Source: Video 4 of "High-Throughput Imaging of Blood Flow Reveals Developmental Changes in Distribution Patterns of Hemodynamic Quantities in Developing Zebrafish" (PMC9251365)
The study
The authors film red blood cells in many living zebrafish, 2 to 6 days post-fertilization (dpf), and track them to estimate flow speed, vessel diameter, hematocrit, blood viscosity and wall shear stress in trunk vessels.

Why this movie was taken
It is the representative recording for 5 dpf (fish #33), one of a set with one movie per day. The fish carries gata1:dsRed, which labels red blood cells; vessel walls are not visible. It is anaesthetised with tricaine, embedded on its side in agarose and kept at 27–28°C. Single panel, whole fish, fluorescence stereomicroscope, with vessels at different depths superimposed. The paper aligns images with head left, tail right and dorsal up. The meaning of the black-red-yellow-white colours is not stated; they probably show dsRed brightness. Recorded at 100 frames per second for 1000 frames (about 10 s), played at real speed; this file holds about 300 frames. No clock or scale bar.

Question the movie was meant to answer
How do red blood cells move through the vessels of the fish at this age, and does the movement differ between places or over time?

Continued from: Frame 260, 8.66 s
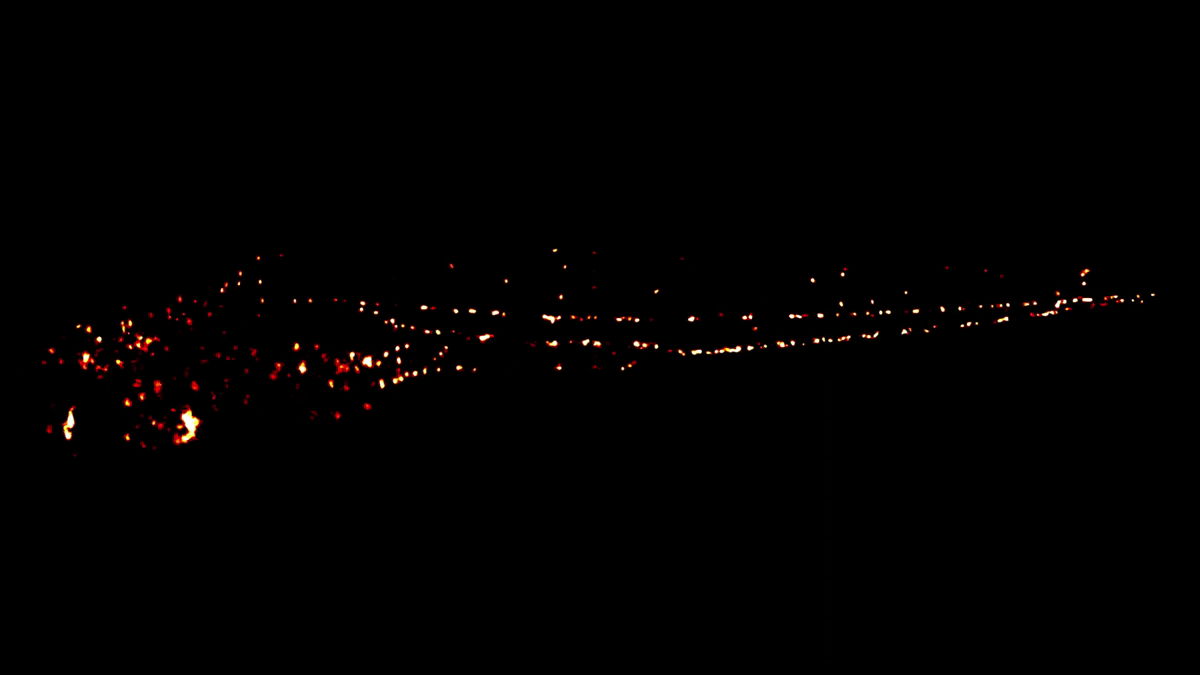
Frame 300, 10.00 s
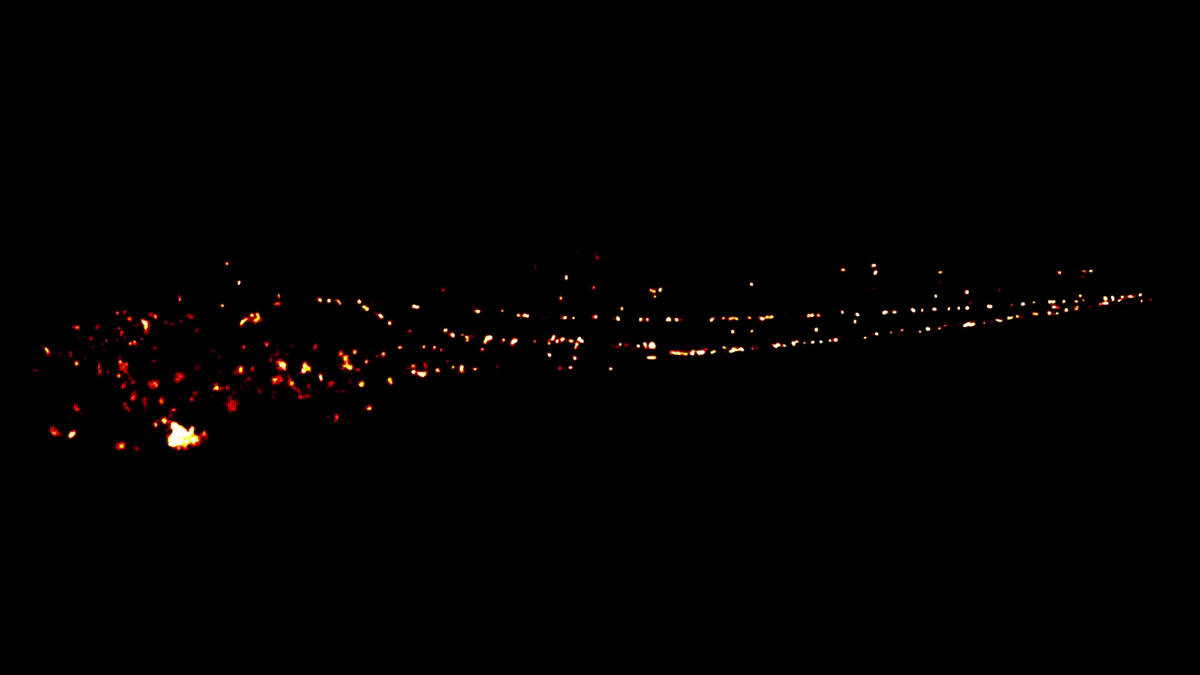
The heart completes another beat of about 0.26 s, so its rhythm looks steady to the end of the recording. Red cells in the ventricle spread forward, form a smaller group in the outflow tract and disperse. A compact group gathers dorsally in the atrium, then drops and becomes a large ventral pool within about 0.07 s, fitting ejection, atrial refilling and rapid ventricular filling by atrial contraction. The slow cluster in the eye splits in two during the pulse, again suggesting that each pulse moves these cells on.

Red cell supply keeps shifting: cells have largely refilled the sparse mid-trunk aorta, whose gaps have moved tailward, the foremost cardinal file is more closely packed, and a cluster gathers near its head end, probably awaiting descent to the heart. The front gut-associated file still carries cells. Dorsal cells still barely advance, and the halted mid-trunk cell stays put, so beating is regular while delivery and speed remain local.

Red cells now fill much of the stretch that was sparse in aorta and vein, as expected of passing plasma-rich blood.

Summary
In this 5 dpf fish, a closed circulation moves red cells by regular heartbeats, and the pulse weakens away from the heart. About 38 ventricular fillings in 10 s give a period near 0.26 s, or 230 beats per minute. In each cycle red cells from the presumed common cardinal vein gather slowly in a dorsal pool, probably the atrium, drop abruptly into a ventral pool, probably the ventricle, and leave through a front group that is probably outflow tract leading to the gill arches (0.13–0.27 s, repeated through 10.00 s). Aortic acceleration begins as the ventral pool empties, which supports this order. Aortic cells advance tailward, fastest anteriorly, where speed varies about 2.5-fold within a beat, and slow without stopping, probably helped by elastic recoil. Venous cells return headward evenly in the tail, but near the heart their speed varies about twofold and is lowest as the atrium empties. While the rhythm holds, cell supply shifts: dense packets descend the common cardinal vein around 1.8, 2.5–3.1 and 5.8–6.5 s. Cell-poor stretches travel tailward in the aorta and headward in the vein. Dorsal branches stay sparse and mostly slow.

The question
The movie answers it partly, but the main pattern is clear. Red cell movement differs by place: aortic cells move tailward in pulses, fastest anteriorly, trunk venous cells move headward more evenly, and cells near the tail tip and in most dorsal branches barely advance within a beat (0.00–0.20 s). It also varies within each beat, with peak aortic speed arriving about 0.06 s later in the tail than in the front trunk. Over seconds, cell distribution changes (1.81, 3.75, 5.18 and 6.99 s), but the beat shows no lasting change in rhythm and aortic speed averaged over a beat stays steady. Absolute speeds and vessel diameters remain unresolved because scale and walls are missing, and several vessel and chamber identities are inferred because depths overlap. One fish cannot show change with age.

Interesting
1. *Red cell load varies between regular beats.* The brightness of the ventricular pool ranges from about 25% below to 25% above its mean without a missed beat, and its fullest beats (3.0–3.3 and 6.7 s) follow the densest packets in the common cardinal vein. Uneven venous delivery probably sets the load. Moderately sure: the link is moderate (r about 0.5), and brightness saturates and mixes depths. Test: image labelled heart walls and red cells by light-sheet, measuring chamber volume and cell number per beat.

2. *Cells in the eye advance in steps, once per beat* (1.81, 6.99, 8.66 and 10.00 s). They circle the centre of the dark eye, probably in the hyaloid vessels around the lens, surging after ejection and nearly stalling before the next beat. These narrow vessels may lack the elastic smoothing that keeps aortic cells drifting. The location and timing are fairly secure; the mechanism is not. Test: image these vessels with an endothelial reporter at high speed and slow the heart reversibly.

3. *Dorsal branches receive few red cells, and one stalls repeatedly.* Most cells take about 2–3 s to cross an intersegmental vessel, up some branches and down others, whereas one branch just behind the head is crossed in about 0.3 s. In a mid-trunk branch a single cell sits almost still to 2.5 s, shifts, halts until 5.3 s, descends, then halts again from about 8 s. Unequal cell sharing at branch points, local pressure balance or a narrow lumen could explain this. Sparse, slow cells are clear; the cause is not. Test: combine endothelial labelling with a plasma tracer to distinguish plasma flow from true stasis.

